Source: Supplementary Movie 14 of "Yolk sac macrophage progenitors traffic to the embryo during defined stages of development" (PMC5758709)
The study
The authors use genetic fate mapping and intravital microscopy of mouse yolk sac and embryos to ask whether, how and when macrophage progenitors formed in the yolk sac reach the embryo.

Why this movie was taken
It shows the yolk sac at embryonic day 12.5 in a Csf1r-MerCreMer:Rosa26-eYFP embryo. One dose of 4-hydroxytamoxifen at E8.5 switched on YFP permanently in cells expressing Csf1r at about that time, so these cells and their descendants are labelled (green). The label is not exclusive to macrophages; other blood cells can carry it. Yolk sac tissue is also autofluorescent in this channel, and the authors identified vessel borders by the natural contrast of the image. Single panel, intravital microscopy (apparently widefield epifluorescence). The printed clock runs from 0 to 78 sec; scale bar 100 µm.

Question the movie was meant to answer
At this stage, how are labelled cells distributed in the yolk sac, and are any seen within the vessels; if so, how often and how do they behave?

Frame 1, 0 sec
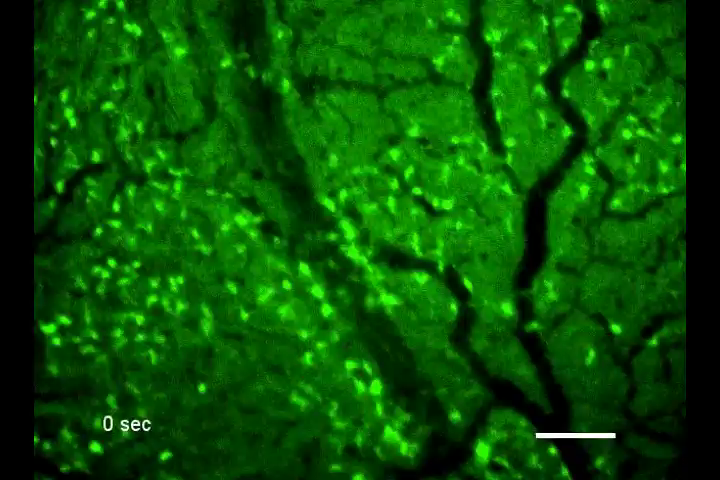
The yolk sac is a thin membrane of endoderm and mesoderm carrying a branching vascular network that exchanges blood with the embryo through the vitelline vessels. It is also an early site of blood formation: from other work, its erythro-myeloid progenitors yield macrophages, some staying in the membrane and others seeding embryonic organs, with the bloodstream as a plausible route. The pulse at E8.5 permanently marked cells then expressing Csf1r, so YFP four days later reports ancestry, not current Csf1r expression or proof of macrophage identity. The movie tests whether any of these descendants are still in the circulation at E12.5.

At this moment the labelled population is large and mostly in the tissue. Many compact or slightly elongated cells, roughly 10–15 µm across, lie between vessels, densest beside the broad, blurred vessel and in the membrane to one side of it, sparser among the finer branches. Vessels stand out as dark channels against the autofluorescent tissue, probably because red-cell haemoglobin absorbs light and blood fluoresces little. Their sharply defined lumens look almost free of YFP cells. Several cells touch vessel borders, but a single frame cannot tell perivascular cells from cells adhering inside, or reveal flow; fast-moving cells could also be missed.

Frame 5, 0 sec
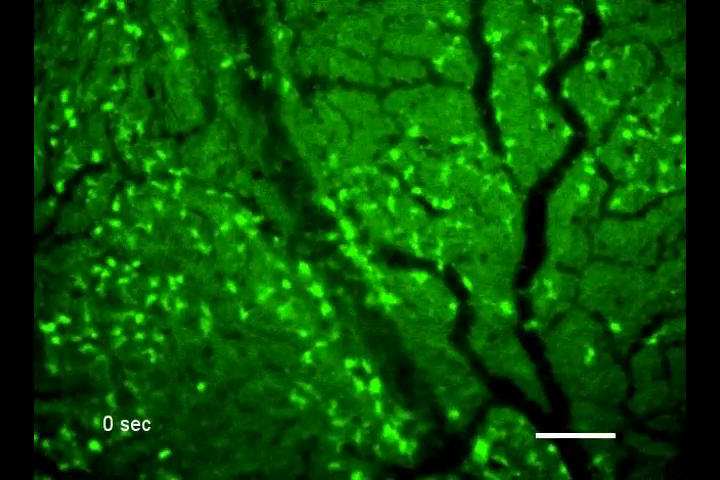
Over less than a second the labelled population stays put. The YFP cells beside the broad vessel, those touching the finer vessels and the ring-like cluster all keep the same neighbours, and none visibly enters, leaves or travels along a lumen. This fits tissue-resident or firmly attached cells. A freely circulating cell could cross much of a vessel in this time, whereas crawling leukocytes, known from other tissues to move micrometres per minute, would not shift measurably. Stillness here therefore argues against free flow for these cells, but not against slow migration.

The sharp, dark lumens remain free of obvious labelled cells. Shading inside the broad vessel changes slightly and becomes patchier, possibly as unlabelled red cells pass, but a small change in focus could do the same, so it does not establish flow. This interval is too short to estimate how often labelled cells circulate.

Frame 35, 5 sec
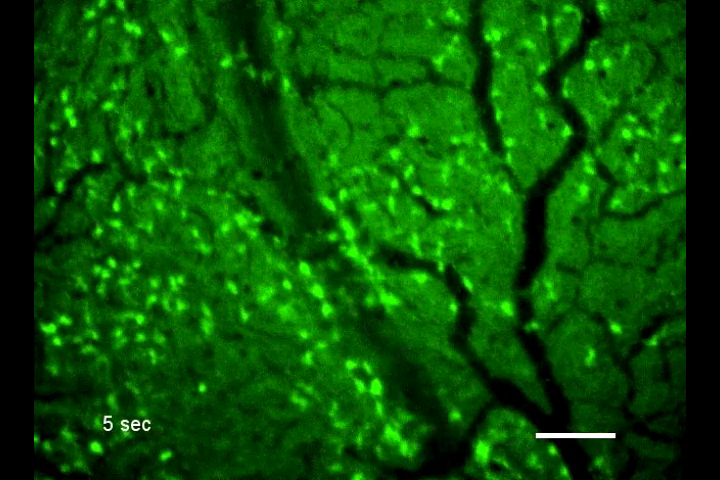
The yolk sac keeps its labelled cells in place for a further five seconds. The YFP cells lining the broad vessel, the ring-like cluster and the cells at the edges of the finer branches all hold their positions, as expected of resident or firmly attached cells. Crawling at micrometres per minute would still be almost undetectable.

Blood, by contrast, is probably moving in vessels of two sizes. The broad vessel's dark interior changes with every new image, several times more than the solid tissue beside it, while neighbouring cells stay put. This favours passing, unevenly packed unlabelled red cells over a focus change. The shading has no trackable front, so it gives no direction or speed. Between the two sharply defined vessels, a dark unlabelled spot about 10 µm across creeps roughly 20 µm toward their junction. At several micrometres per second it is far too fast for a crawling leukocyte and suits a haemoglobin-rich red cell moving slowly through a capillary.

No distinct YFP cell appears travelling in any lumen. Labelled cells therefore look uncommon in the blood here so far, but a fast one could blur or pass between exposures.

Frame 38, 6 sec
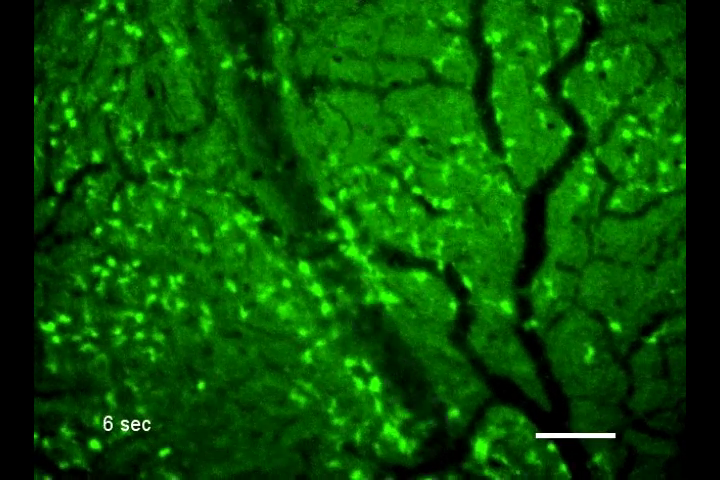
Over this further second or less, the yolk sac shows no resolvable migration or circulation of its labelled cells. The YFP cells along the broad vessel, in the ring-like cluster and against the finer branches keep their positions and neighbours, still consistent with tissue residence or firm attachment.

The broad vessel's interior becomes abruptly patchier, with its dark region extending further along the lumen. Only one new exposure falls in this interval, so the abruptness says nothing about how quickly the blood changed. Fine texture also sharpens across the surrounding membrane at the same moment, so part of the change is probably a shift or refresh of the image. The lumen nevertheless changes more than the solid tissue beside it, which keeps moving, unevenly packed red cells the likelier explanation for the remainder. No direction can be read from it.

No distinct YFP cell appears within the sharply defined lumens. This adds slightly to the impression that labelled cells are rare in blood here, although six seconds is a small sample and fast cells could escape detection.

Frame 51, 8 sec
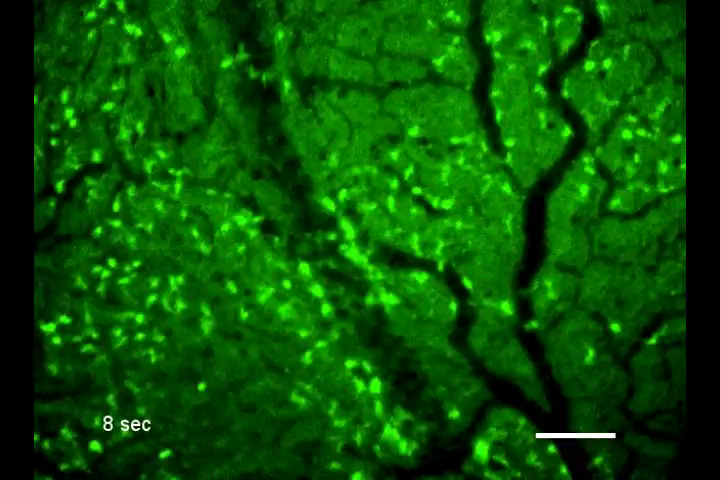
The yolk sac again holds its labelled cells in place over about two seconds. The YFP cells along the broad vessel, in the ring-like cluster and beside the finer branches keep the same neighbours, so residence or firm attachment remains the best reading. Several cells away from the vessels have angular or short-branched outlines rather than the round shape expected of a free blood cell. That would suit tissue macrophages spread among their neighbours, but shape and an inherited label cannot prove identity.

Blood in the broad vessel probably keeps moving. Its shading is redrawn at each new exposure while the solid tissue around it changes much less, as passing, unevenly packed red cells would do. Only the last mottling coincides with a texture change across the whole membrane, so that step is probably partly image refresh. Between the two sharply defined vessels, the dark unlabelled spot creeps on by about 20 µm toward their junction, again at a pace suited to a red cell in a narrow capillary.

No YFP cell can be followed along a lumen. After eight seconds, labelled cells still look rare in the visible bloodstream, although fast or out-of-focus cells could be missed, particularly in the blurred vessel.

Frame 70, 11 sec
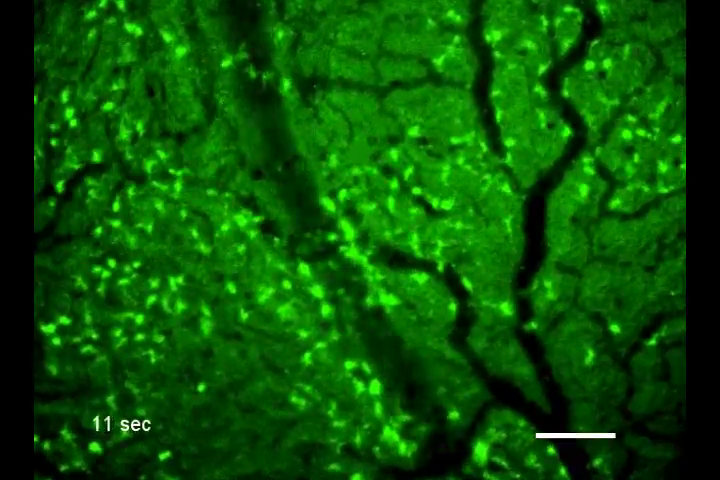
The yolk sac's labelled cells stay anchored for about three more seconds, including a few YFP cells that appear to cross the broad vessel. These cells and the dense row along its course remain sharp and fixed while the vessel itself is blurred. They therefore probably sit in the membrane at a different depth from the lumen, rather than inside it, although firm attachment to the vessel wall cannot be excluded.

Within the broad vessel, the mottling smooths out early and the darker zones keep rearranging while neighbouring cells stay unchanged. Changes largely confined to the lumen fit moving, unevenly packed red cells, but the shading follows no consistent direction. In the tissue between the two sharply defined vessels, the dark unlabelled spot advances about 40 µm further toward their junction. It is hard to see where it crosses the brightest tissue, so its continuity there is probable rather than certain.

No distinct YFP cell passes through any lumen. At eleven seconds, labelled cells remain abundant in the tissue and undetected in the visible bloodstream, with fast or out-of-focus cells still liable to be missed.

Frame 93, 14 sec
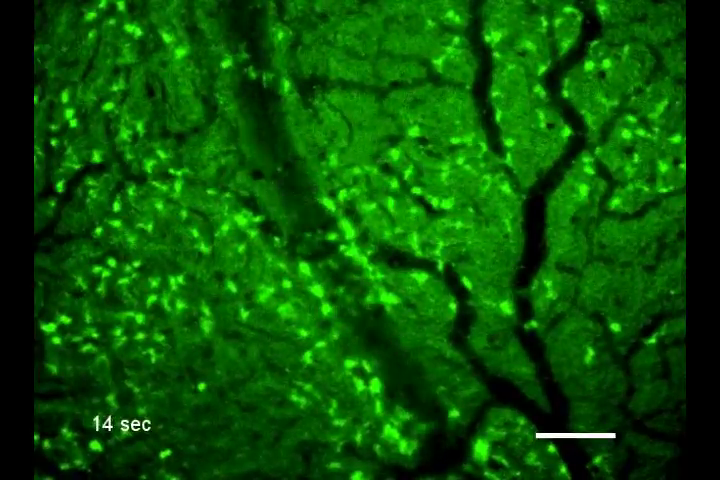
The yolk sac's labelled population stays anchored while an unlabelled cell continues its slow passage between the two sharply defined vessels. The dark spot, about 10 µm across, darkens at about 12 seconds as it reaches a small dim patch that was already present in the tissue there. It slows to roughly 5 µm per second but does not stop, and by 14 seconds it is edging out on the side toward the vessels' junction, while the YFP cells around it do not move. Its size, darkness and path would suit a haemoglobin-rich red cell in a narrow capillary, perhaps one of the large nucleated primitive erythroblasts known to circulate at this age [PMC3904103].

In the broad vessel, the dark zones keep changing shape without a consistent direction, again compatible with moving blood.

No distinct YFP cell travels through a lumen. Fourteen seconds without one strengthens the contrast between abundant labelled tissue cells and few, if any, detectable in blood, though fast cells could still be missed.

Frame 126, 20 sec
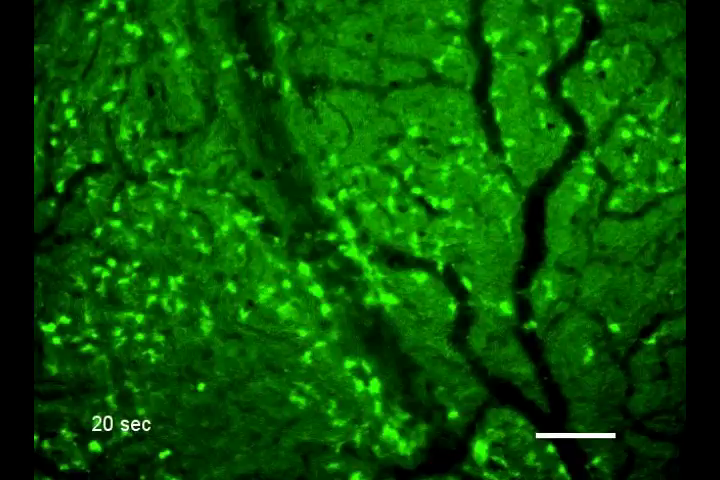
The yolk sac's fine capillary bed passes unlabelled blood cells slowly and continuously, while its YFP cells stay anchored. The dark spot between the two sharply defined vessels does not simply fade: it slides on toward their junction at about 10 µm per second and is lost beside it at about 18 seconds. Two similar spots emerge near the fine cross-branches beside the broad vessel, one at about 15 seconds and one at about 18. They follow each other along the same narrow path at roughly 10–13 µm per second, and the leader slows as it nears 20 seconds. Following one track in single file is what red cells in a capillary should do, and it argues against focus or compression as the cause.

The broad vessel's shading shifts again without a consistent direction. The YFP cells along it and in the ring-like cluster keep their neighbours, and none is seen travelling in a lumen. Twenty seconds without a detected passage makes frequent circulation of bright labelled cells here less likely, though fast or out-of-focus ones could still be missed.

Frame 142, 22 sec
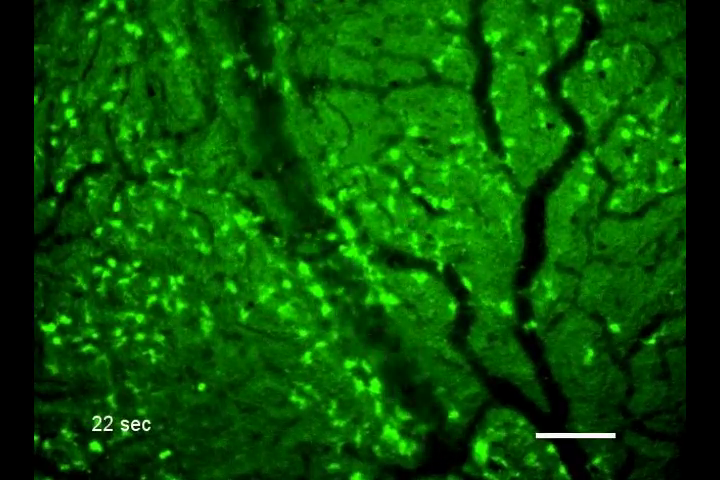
The yolk sac's capillary bed keeps carrying its two unlabelled cells, while its YFP cells stay anchored. Between the broad vessel and the neighbouring sharp vessel, the rear dark spot creeps about 20 µm over two to three seconds. The one ahead has slowed to about 3 µm per second and moves by less than its own width, so the gap between them narrows. The rear cell's 8 µm per second is far too fast for a crawling leukocyte, but suits an unlabelled, haemoglobin-rich red cell squeezing through a narrow capillary. The slowing of the leader would fit a tighter or less strongly driven segment ahead.

In the broad vessel's lower stretch, an almost continuous dark column breaks into patches by 22 seconds, while neighbouring cells stay sharp. Unevenly packed red cells could produce this, but no patch can be followed far enough to give a direction, and compression may contribute.

No YFP cell travels in a lumen, so the moving material detectable here is unlabelled.

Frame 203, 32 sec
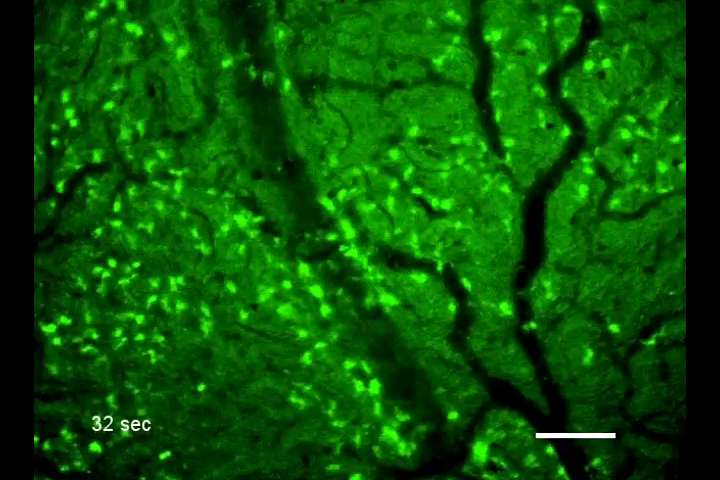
The yolk sac's labelled population stays anchored for another ten seconds, long enough to begin saying something about crawling. The YFP cells along the broad vessel, in the ring-like cluster and against the sharp vessels keep their positions and neighbours. At 10 µm per minute, a leukocyte would have moved about 5 µm since the start, roughly half a cell width, and no such shift is apparent. Fast crawling therefore looks unlikely for these cells, while slower patrolling or probing remains possible.

The two dark cells in the capillary beside them do move, by about 35–45 µm each, still in single file. Both are slower here, at roughly 4 µm per second, so this stretch of the capillary is probably narrow or weakly perfused.

In the broad vessel's lower stretch, the patches merge into a nearly continuous dark column by about 24–25 seconds, which pales and breaks up again by 32, while adjacent cells hold still. Variable red-cell packing could cause this reversible change, but it reveals no flow direction.

No YFP cell is detectable travelling in a lumen. The dark, sharply defined vessels should show a bright, slow or stationary cell well, although a rapid passage could be missed.

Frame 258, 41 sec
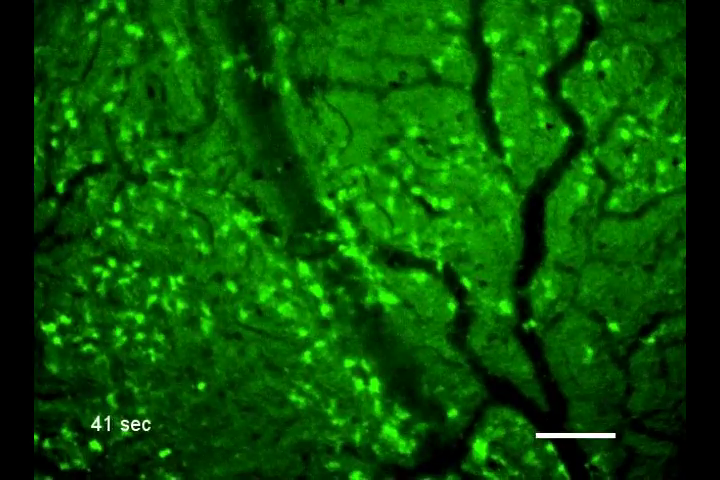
The yolk sac circulation now visibly carries a YFP-labelled cell. It enters the broad vessel at the end beyond the ring-like cluster at about 36 seconds, passes that cluster as a short streak, slips between the anchored cells that cross the vessel at about 37, and leaves along the upper stretch at about 38. It occupies a new place further along the lumen in seven successive images, covering about 550 µm in 2.4 seconds, or roughly 230 µm per second. That is the speed of a cell carried by blood, not one crawling, and it shows that blood in this vessel runs from the lower toward the upper stretch. The cell is small, about 6 by 12–17 µm, probably lengthened by motion during exposure.

The label would fit a circulating macrophage or progenitor, but also another blood cell descended from Csf1r-expressing ancestors. The anchored YFP population does not move. Between the broad and sharp vessels, the two dark unlabelled cells creep on in single file, speeding up from about 5 to about 10 µm per second, which is still far slower than flow in the broad vessel.

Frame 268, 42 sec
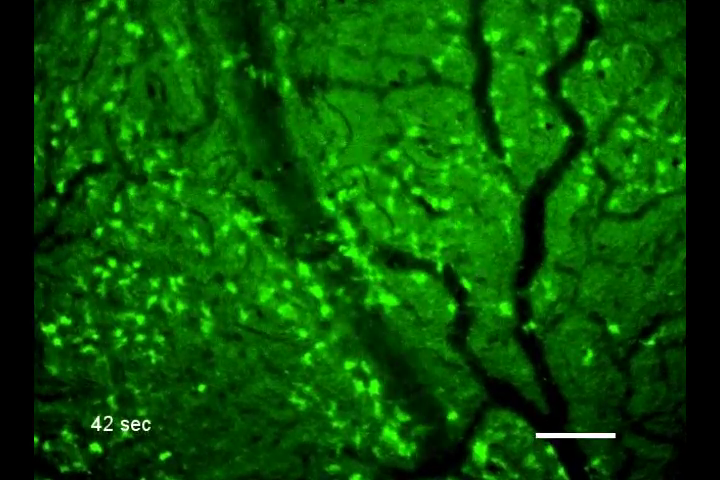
The yolk sac shows no further clear labelled-cell transit in this second, so the cell carried through the broad vessel at 36–38 seconds was not the start of a steady stream. The YFP cells along the broad vessel, in the ring-like cluster and against the sharp vessels keep their places. Any brightening inside the broad lumen is faint and no more distinct than its usual mottling, although one second is too short to set a rate and a dim or fast cell could still be missed.

In the broad vessel's lower stretch, the uneven dark interior fills into a more continuous column almost at once, then varies only slightly while the adjacent cells stay sharp and still. This repeats the earlier cycle of patchy and continuous shading and fits changing red-cell packing in flowing blood. No edge can be followed along the vessel, so the shading itself adds nothing on speed, and compression may contribute.

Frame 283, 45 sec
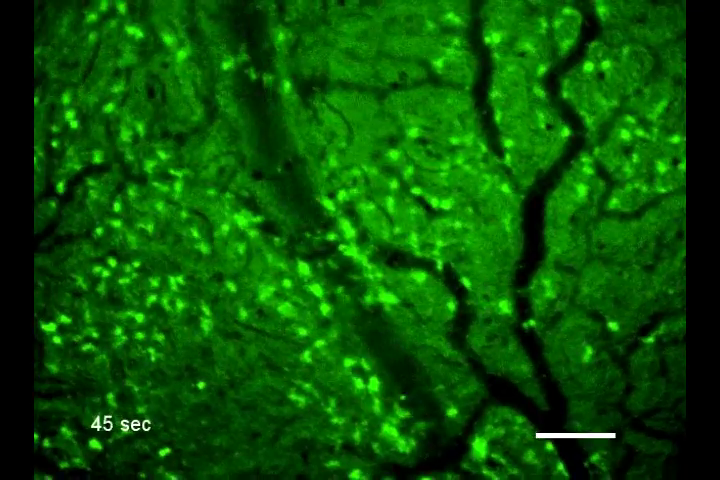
The yolk sac's broad vessel now carries a second labelled cell, and this one slows at the wall. At about 44 seconds a bright, compact body roughly 8 µm across enters the lumen at the end beyond the ring-like cluster. It moves about 60 µm toward the upper stretch within one exposure interval, close to 180 µm per second, then only about 25 µm in the next. At 45 seconds it lies at the edge of the lumen beside the dense group of anchored YFP cells, where the vessel was dark a moment before. A cell that arrives with the blood and drops to a fraction of its speed at the vessel edge suits contact with the endothelium, by rolling or temporary adhesion. It is smaller than most anchored cells, and its identity is unknown.

The whole membrane also shifts slightly in the last image, but too little to produce this approach. The dark interior of the broad vessel breaks into patches and rejoins, again compatible with uneven red-cell packing. The sharply defined vessels still show no travelling YFP cell, so labelled traffic remains sparse beside the abundant, anchored tissue population.

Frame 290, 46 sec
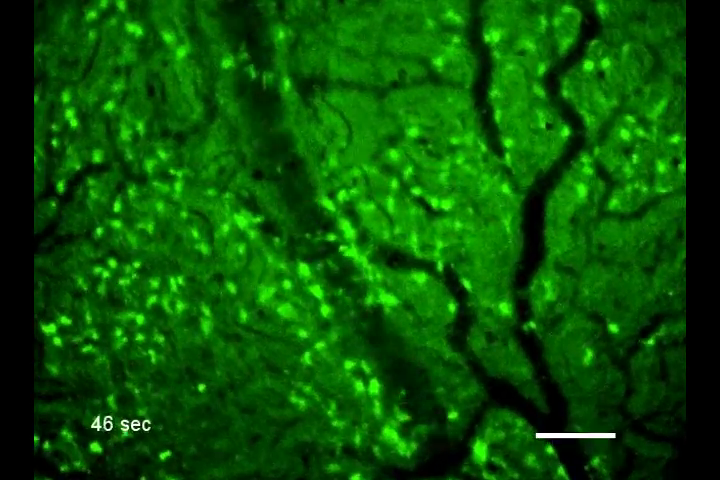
The yolk sac's second circulating cell is now nearly arrested in the broad vessel. The bright body stays at the edge of the lower stretch, beside the anchored YFP cells, and moves only about 5 µm toward the upper stretch in roughly a second. It is dimmer in some images but still there at 46 seconds. A cell that entered at about 180 µm per second and now barely moves, while the dark blood beside it keeps changing, is probably held or rolling slowly on the endothelium; a slow layer of blood next to the wall is a weaker alternative. The same study lists temporary re-adhesion of labelled cells in the yolk sac at E10.5, so a brief wall contact is plausible here, although the adhesion itself is not labelled.

The dark column in the same stretch thins and breaks into patches, then darkens again farther along, while the upper stretch turns mottled. This fits unevenly packed red cells, but no patch can be followed. The sharply defined vessels again show no travelling YFP cell.

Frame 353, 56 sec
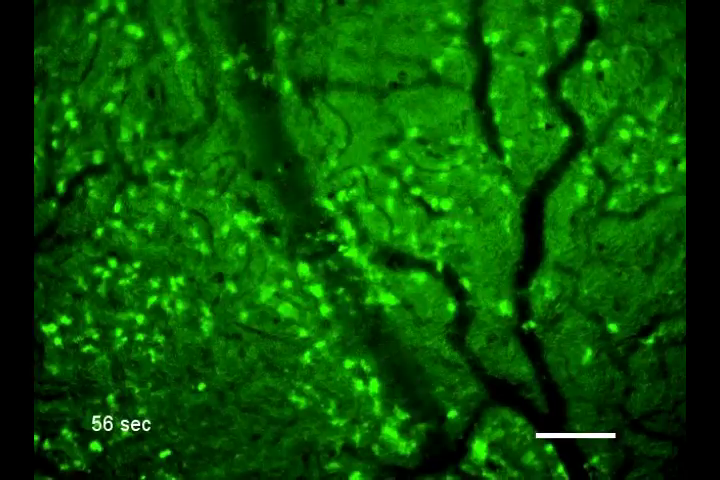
The yolk sac's labelled cell leaves the wall and rejoins the blood. After about a second and a half of near arrest, the bright body moves off at about 46.5 seconds and is carried past the ring-like cluster, between the cells crossing the broad vessel, and up the upper stretch by about 48.5. It covers about 400 µm in two seconds, near 200 µm per second, in the same direction as the first cell. Arrival, slowing and release together suit temporary adhesion or slow rolling rather than permanent capture.

The two dark unlabelled cells meanwhile finish their passage through the capillary between the sharply defined vessels. They close up beside fixed dim patches in the tissue above the junction at 47–49 seconds, which makes them look like a cluster. They then move on at about 12–15 µm per second and reach the junction together at about 51–52. They have crept about 300 µm since 15–18 seconds, so this is slow but continuous red-cell transit, probably delayed at narrow segments.

The anchored cells keep their neighbours. At 10 µm per minute, a crawling cell would by now have moved nearly its own width, so residence or firm attachment is better supported.

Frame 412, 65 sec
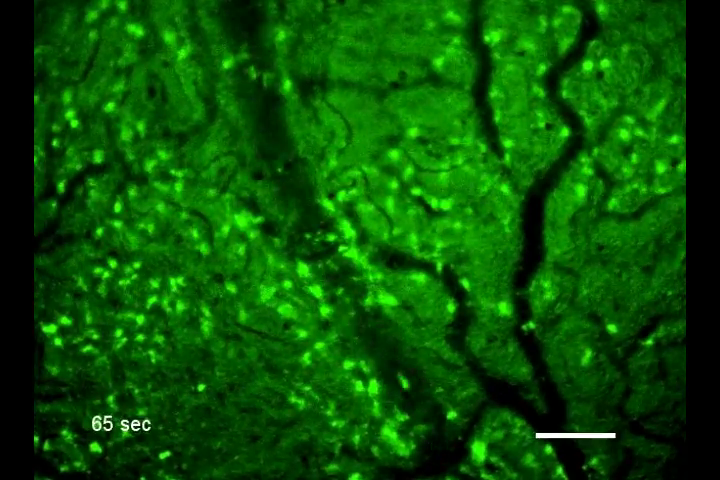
The yolk sac's broad vessel now receives its third and brightest circulating labelled cell. At about 65 seconds it appears, blurred and elongated, at the vessel's end beyond the ring-like cluster. In the next exposure it lies about 95 µm further along, beside that cluster, as a bright body roughly 8–10 by 20 µm drawn out along the vessel. That step, in the same direction as the two earlier cells, corresponds to roughly 250–300 µm per second, so it is carried by blood rather than stretched along the wall. Its brightness matches that of the anchored YFP cells, which stay put. YFP ancestry still does not make it a macrophage.

No other labelled cell is seen in the broad vessel in the preceding nine seconds, so such passages are intermittent. The dark column around it stays largely continuous until about 62 seconds, then becomes patchy, compatible with changing red-cell packing. The sharply defined vessels show no labelled traveller.

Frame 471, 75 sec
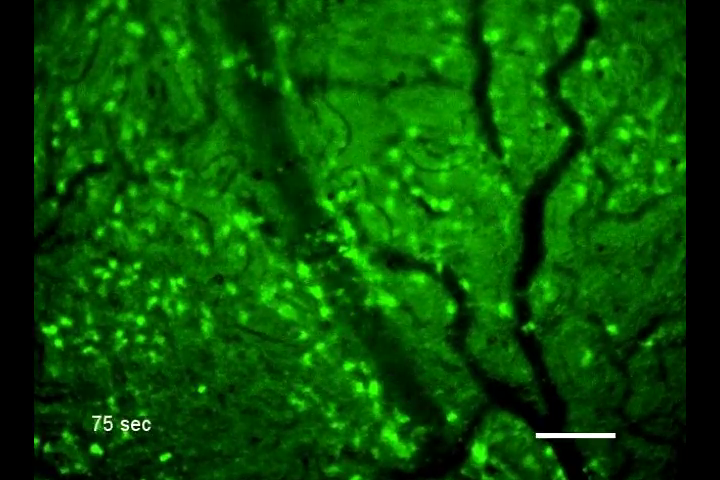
The yolk sac's broad vessel carries the third labelled cell away in full view. At 66 seconds the bright body is among the anchored cells that cross the vessel, about 225 µm beyond its place beside the ring-like cluster. In the next exposure it is a faint streak about 70 µm long in the upper stretch, and it is gone by 67, while the adjacent YFP cells remain sharp and in place. It has travelled about 500 µm in little more than a second, around 450 µm per second, about twice the speed of the first cell. The lengthening streak fits faster movement during the exposure, perhaps nearer the stream's centre or later in a pulse. Unlike the second cell, it shows no pause.

No comparable body is followed along any lumen up to 75 seconds. The broad vessel's shading alternates between patchy and continuous again, as expected of flowing, unevenly packed blood.

The tissue population keeps its neighbours. A cell crawling at 10 µm per minute would by now have moved about 12 µm, roughly its own width, so the case for residence or firm attachment strengthens.

